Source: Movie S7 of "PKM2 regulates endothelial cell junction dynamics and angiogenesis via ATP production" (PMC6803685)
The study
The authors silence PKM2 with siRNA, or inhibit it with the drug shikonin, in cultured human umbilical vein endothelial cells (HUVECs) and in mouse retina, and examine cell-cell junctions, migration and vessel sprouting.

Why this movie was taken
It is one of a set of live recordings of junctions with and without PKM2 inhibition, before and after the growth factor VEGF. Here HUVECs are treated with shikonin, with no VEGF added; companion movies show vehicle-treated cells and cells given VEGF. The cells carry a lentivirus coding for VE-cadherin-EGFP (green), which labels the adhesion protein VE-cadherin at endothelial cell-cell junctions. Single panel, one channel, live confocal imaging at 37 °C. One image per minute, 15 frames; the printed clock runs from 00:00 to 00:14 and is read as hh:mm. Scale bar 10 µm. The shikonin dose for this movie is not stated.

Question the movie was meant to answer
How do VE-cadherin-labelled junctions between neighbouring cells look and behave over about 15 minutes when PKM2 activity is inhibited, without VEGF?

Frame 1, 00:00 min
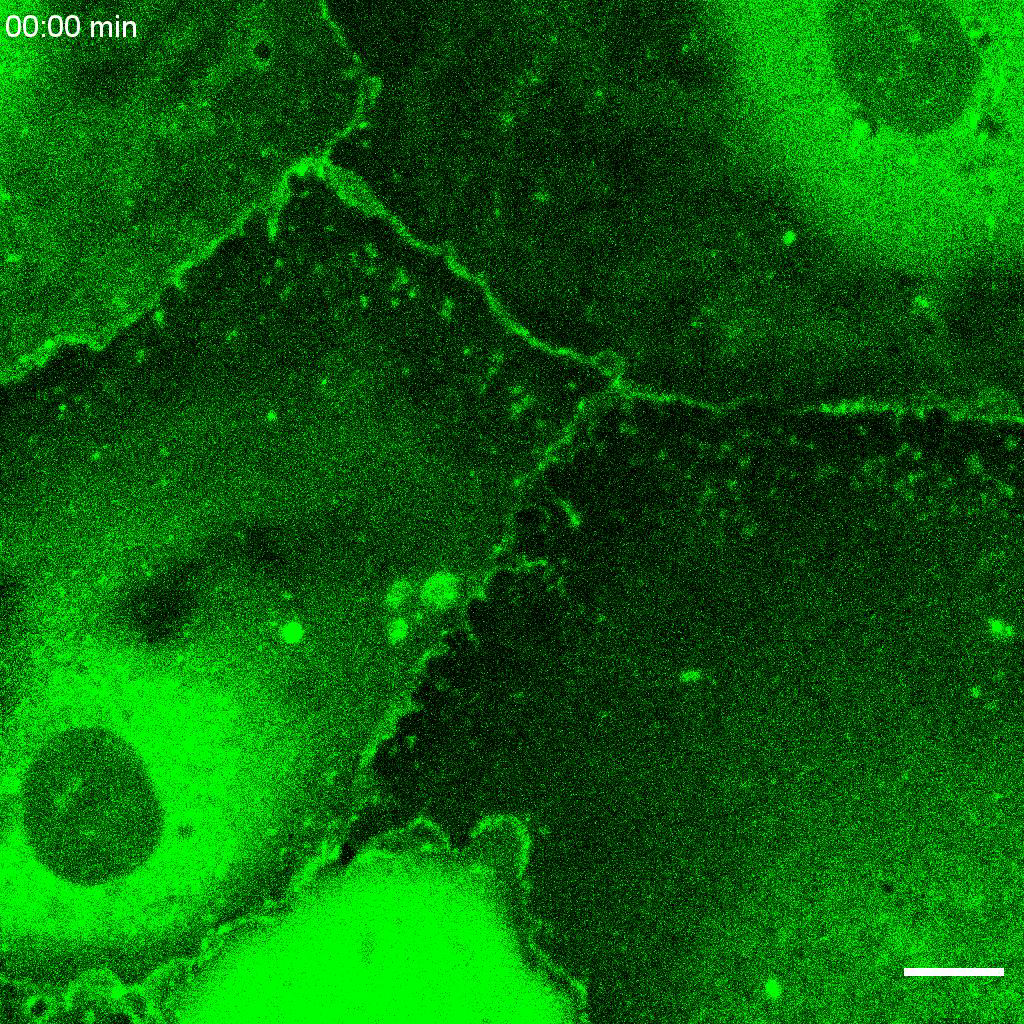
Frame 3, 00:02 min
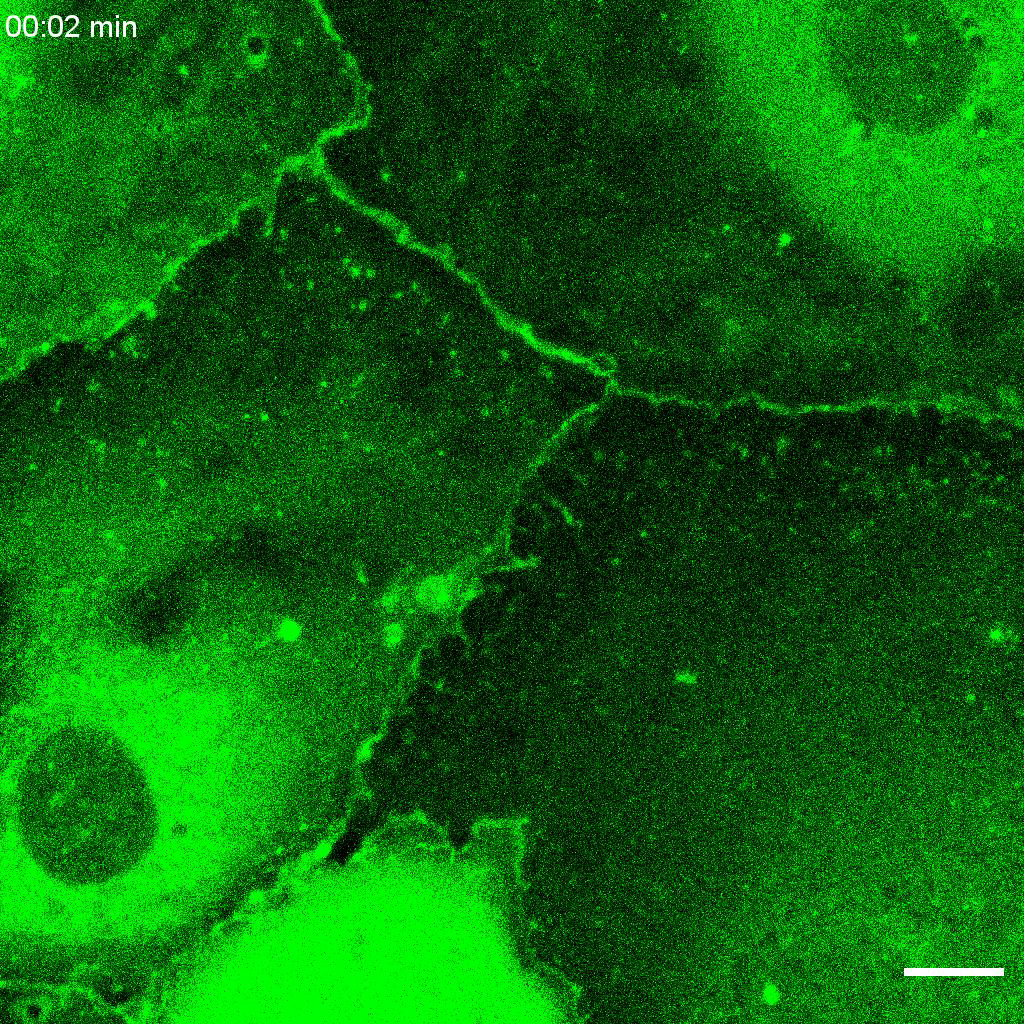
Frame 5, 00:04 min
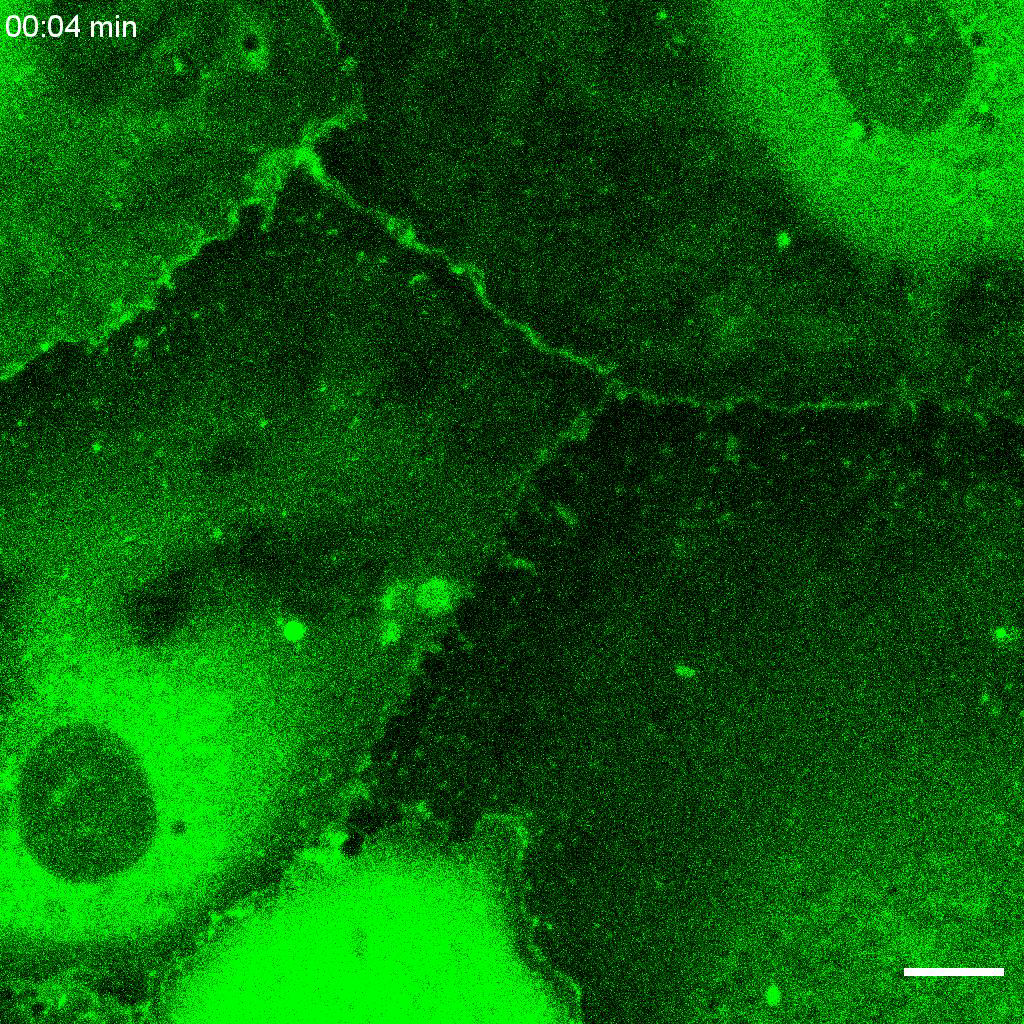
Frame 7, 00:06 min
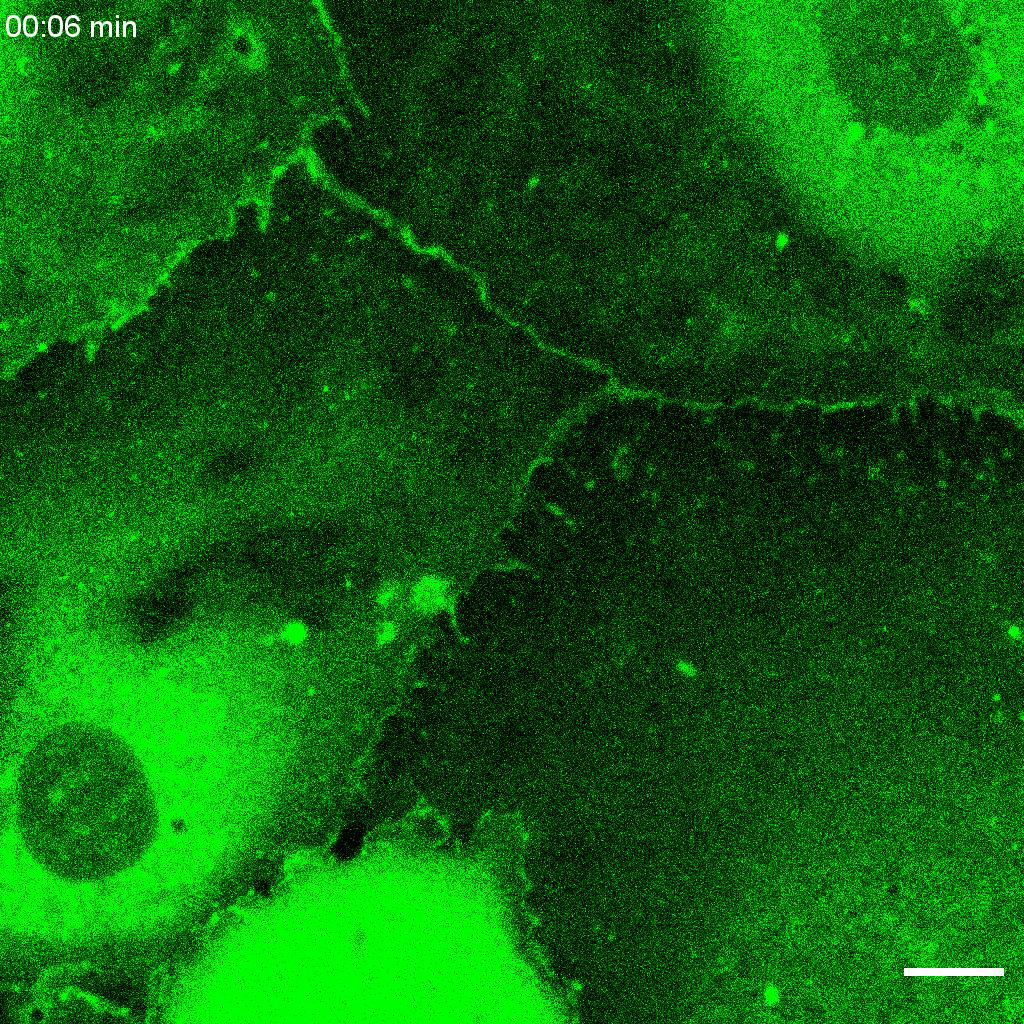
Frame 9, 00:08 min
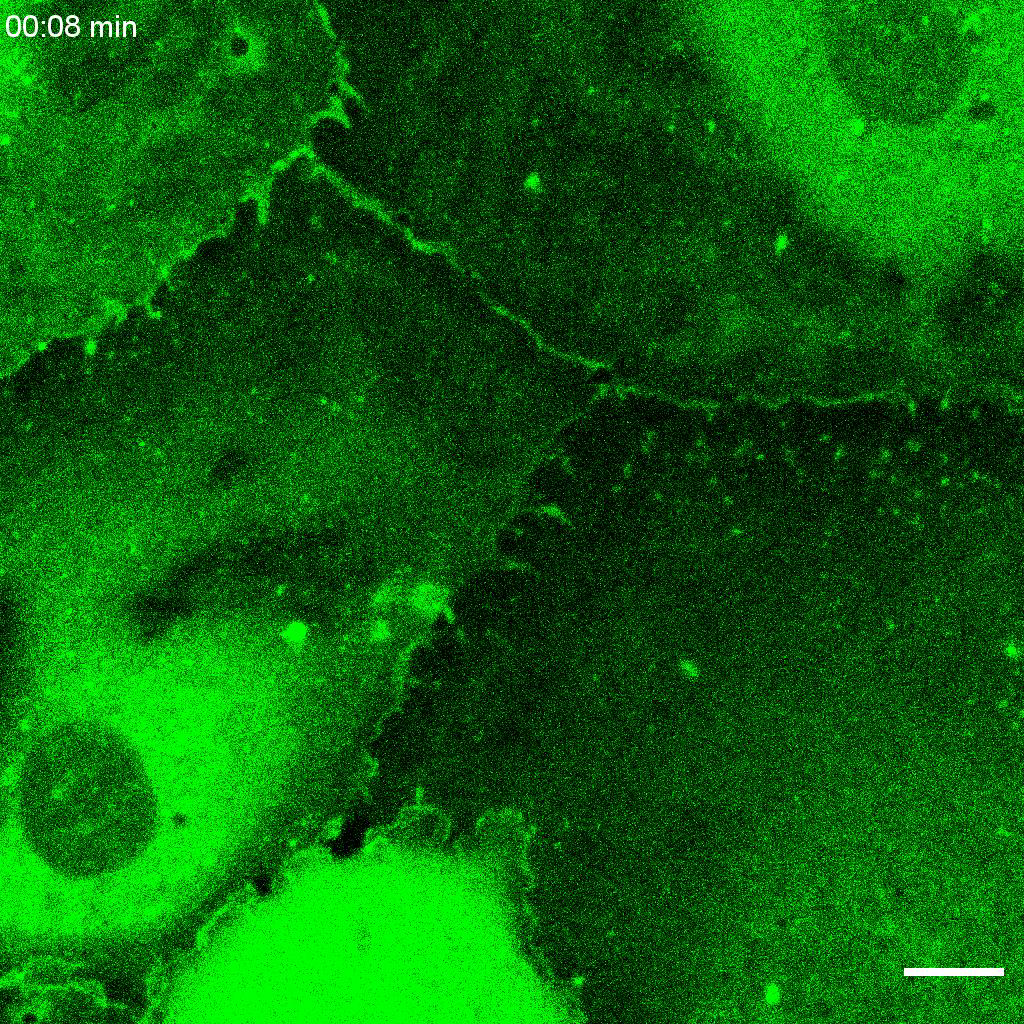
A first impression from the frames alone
VE-cadherin spurs point into the same cell on two different borders. Frames: spurs on the serrated border extend into the lower right cell, and a comb of short spurs along the right-hand border also points into it. Individual spurs persist while the line linking them fades and returns. Established: focal junctions under tension give fragments perpendicular to the border, and VE-cadherin fingers in migrating endothelium are polarised from one cell into its neighbour. Inference: one cell may be pulling inward or being invaded along both borders, which would make spur polarity a cell-level property, not a property of each junction.

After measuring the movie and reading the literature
Junction spurs point into one cell
In one field of drug-treated vessel-lining cells, adhesion spurs on both measured borders of one cell point into that cell, but it is also the dimmer cell on both borders and only one cell was seen, so the movie cannot tell whether the direction belongs to the cell.

Where endothelial cells meet, VE-cadherin can form a smooth line or break into spurs lying across the border. The first reader saw that, in shikonin-treated cells, spurs on two borders of one cell (lower right, LR) point into that cell.

What would settle the cause cannot be run here: there is one colour, no actin and no perturbation, so membrane ownership and tension are untested.

The observation itself holds, for one cell, two borders and one field. Spurs are plain in brightened crops. Long spurs number 41 into LR against 11 on the upper right border (13 frames v 0) and 70 against 22 on the left border (15 v 0); these are detections over frames, not separate spurs. The other three borders of the field show no lean in this movie. Injected spurs were not easier to find on the LR side, and a simulated wavy border without spurs gives smaller leans. Some spurs persist as tracks while the linking line brightens and fades; others turn over. The VEGF movie of the same field keeps both leans, the left one weakly (24 v 24 at the strictest short threshold; 39 v 26 long spurs). No obvious second such cell appears in the four other movies opened.

The interpretation cannot be decided. Two junctions of one cell agreeing is little evidence for a property of the cell. LR is also the dimmer cell on both borders, and with uneven label a bright cell's spurs are easier to see. In the shikonin field all ten border recordings lean to the dimmer side, some negligibly, but in the other movies only 7 of 11 do, with no correlation. My first, stronger correlation was partly a detector bias. Against the cell-level idea, spurs from the upper left cell into the left cell are visible, but their count is 42 v 36, so mixed polarity in that cell is not established either. Border motion away from LR is about the size of drift.

The paper displays what looks like this border in Figure 7A and plots gaps, JAIL and plaques, not direction; Figure S6E gives siRNA stills only. Perpendicular fingers left by a retracting border, and fingers directed from leader into follower, are known. The original finger paper could not be opened.

Verdict: a real example of known asymmetric junctions, left as a lead for a two-colour mosaic with matched expression.

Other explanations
1. Label effect, about 35% as a contributor: the brighter cell's projections are seen better. FOR: LR is the dimmer cell on both borders; in the shikonin field 10 of 10 border recordings (5 borders, two movies, several leans negligible) lean to the dimmer side in the long-spur count. AGAINST: the other movies give 7 of 11 and Spearman -0.10, so it does not generalise; the stronger short-count result (18 of 21, Spearman -0.88) shrank to 17 of 21 and -0.44 with long spurs, so much of it was detector bias. Invisible spurs of a dim cell remain untested.
2. Cell-level property of LR (pulling inward or invaded all round), about 15%. FOR: 2 of 2 scored borders, both movies. AGAINST: one cell; two independent junctions agree by chance half the time; brightness confound.
3. Active protrusions from neighbours (filopodia, JAIL), about 15%. FOR: turnover. AGAINST: thin, mostly stationary, not fan-shaped.
4. Surface folds or focal plane, about 10%. AGAINST: persist and recur in S8; no z-stack.
5. Noise or compression, under 3%: seen directly and tracked.
Probabilities overlap, as the label effect can coexist with the best reading.

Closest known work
Nearest opened: PMC2845098 (passages), endothelial discontinuous junctions orthogonal to the border, appearing and vanishing within minutes as one border retracts and leaves a finger. Same form and timing; it has no PKM2 inhibition, and the passages read do not score polarity around a cell.
PMC13404086 (passages): fingers as tubes from leader into follower, wrapped by the follower. Same polarity idea, known migration direction and ultrastructure.
PMC4947187 (passages): focal junctions under unbalanced pulling, one-sidedness shown by two-colour mosaics, the test missing here.
PMC8110786 (passages): rear of leader pulls front of follower, giving asymmetric junctions.
PMC6159904, the engulfed finger paper: not available, known only by citation.
Left as new: only that one shikonin-treated cell receives spurs on two borders at once.

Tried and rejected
Brighter-to-dimmer spur rule across all movies: looked strong in the short count (18 of 21, rho -0.88) but a spur-free step edge imitates it, and in long spurs it fell to 17 of 21, rho -0.44, with none in the other movies (7 of 11, rho -0.10). Mixed polarity in L as a refutation of a cell-level property: seen by eye, not supported by the S7 count (42 v 36). Border displacement as LR advancing: about the size of drift. Spur density in shikonin v control: other fields, vesicles and detector background (long-spur detections also occur in controls), so no drug effect is claimed.

